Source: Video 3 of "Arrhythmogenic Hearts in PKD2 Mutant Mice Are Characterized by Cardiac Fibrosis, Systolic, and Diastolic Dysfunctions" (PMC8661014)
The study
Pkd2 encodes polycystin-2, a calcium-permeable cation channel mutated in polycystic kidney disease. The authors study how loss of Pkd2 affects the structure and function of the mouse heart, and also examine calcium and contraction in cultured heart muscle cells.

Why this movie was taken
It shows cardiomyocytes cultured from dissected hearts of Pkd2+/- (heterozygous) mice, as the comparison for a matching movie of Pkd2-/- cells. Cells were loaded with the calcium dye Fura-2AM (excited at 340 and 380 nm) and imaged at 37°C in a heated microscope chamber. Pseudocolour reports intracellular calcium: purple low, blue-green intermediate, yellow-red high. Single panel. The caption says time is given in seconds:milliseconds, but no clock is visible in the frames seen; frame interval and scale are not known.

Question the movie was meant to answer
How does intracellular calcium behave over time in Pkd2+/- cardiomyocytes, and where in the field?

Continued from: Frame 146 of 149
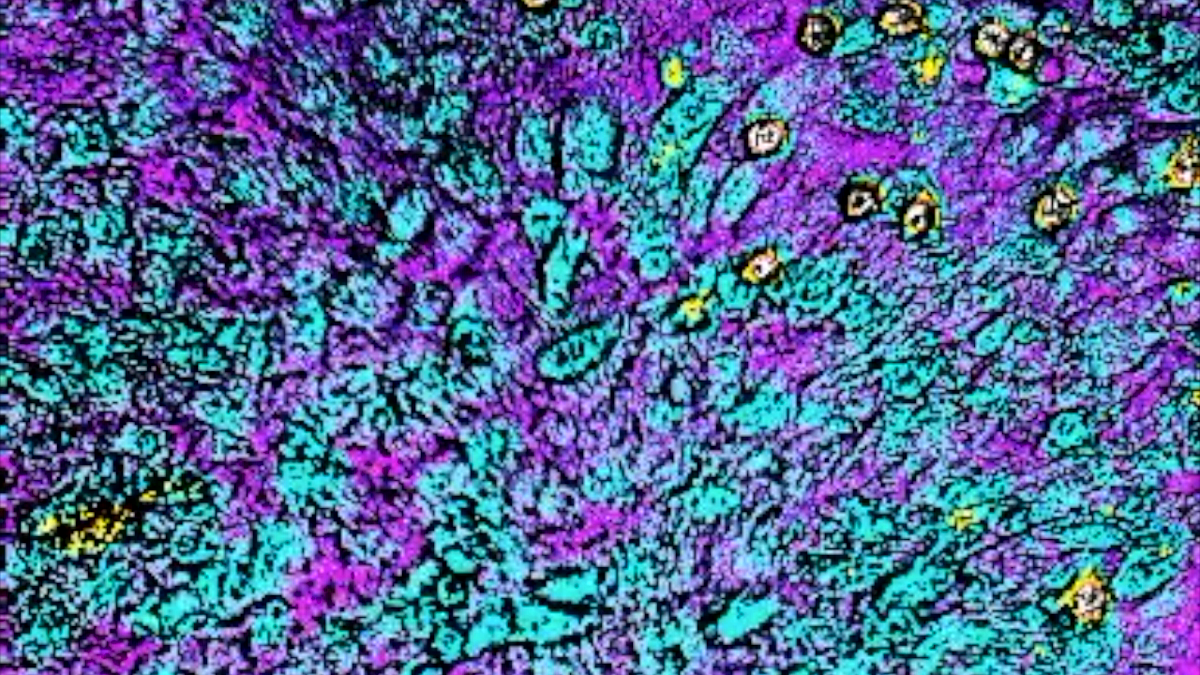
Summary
The Pkd2+/- heart cell layer repeatedly cycles its cytosolic calcium, largely in unison, and contracts with each large rise. In cardiomyocytes generally, an action potential triggers L-type entry and ryanodine-receptor release, then SERCA and the sodium-calcium exchanger remove the calcium; gap junctions probably share excitation here. The layer stays low and still through frame 24, then makes large rises at frames 25, 49, 79, 103 and 145. With each, cell outlines are drawn toward a common zone, most strongly at 145, and they return to rest by 55–73 and 109. Calcium leads: at 79 it is near its peak while shortening has barely begun, and at 37 and 91 the layer is still shortened as calcium falls. Two weak rises, at frames 121 and 133, move nothing. The fifth recovery is not seen. Rounded compact cells start with raised Fura-2 ratios, climb with strong transients and never reach the layer's low level. Each ratio image is held for six frames, so the movie holds only 25 images, and seconds cannot be assigned.

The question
The movie answers this partly. Calcium in Pkd2+/- cells rises and falls repeatedly across most of the field, in a mosaic of responding cells and low patches, with no front at this sampling. Frames 1 and 73 show the low state, 31, 79, 103 and 145 show shared rises, and 37 and 109 show recovery. Large onsets are four, five, four and seven images apart, but beats two and four were first imaged with strong shortening and beats one and three near its start, so beats may come in pairs. Sampling leaves true rate, peak and decay unresolved and could hide a travelling wave. The matching Pkd2-/- movie, with images held the same way, shows smaller rises in a smaller part of its field, but more of them (about nine in 26 images), each with movement. That is one field each, and the display scales may differ.

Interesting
1. Compact cells combine a high resting ratio with responses to strong transients (frames 1, 31, 73, 145). They may be stressed but still excitable or coupled cells. I am confident of the pattern, less so of true overload, because thickness and saturation distort ratios. Calibrated Fura-2, a viability dye, troponin staining and gap-junction block would test this.

2. The oval and elongated cells that stay raised longest (frames 43, 109) are the ones that led the first rise at frame 25, at nearly the same ratios. They probably have a larger load or higher baseline, and slow clearance is not needed to explain most of the pattern. I am fairly sure of the overlap. Weak removal stays possible, since Pkd2+/- mouse hearts have reduced SERCA2A protein (PMC4833351). Fast single-cell decay fits and caffeine pulses would separate these.

3. The fifth contraction is the strongest, at similar calcium, after a long gap with two weak, motionless rises (frames 110–145). The gap may have allowed recovery, or the image may have caught peak shortening; the weak rises may be partial releases, late tails of missed beats or ratio offsets. My confidence in a biological cause is low. Faster imaging with voltage recording and paced stimulation would decide.

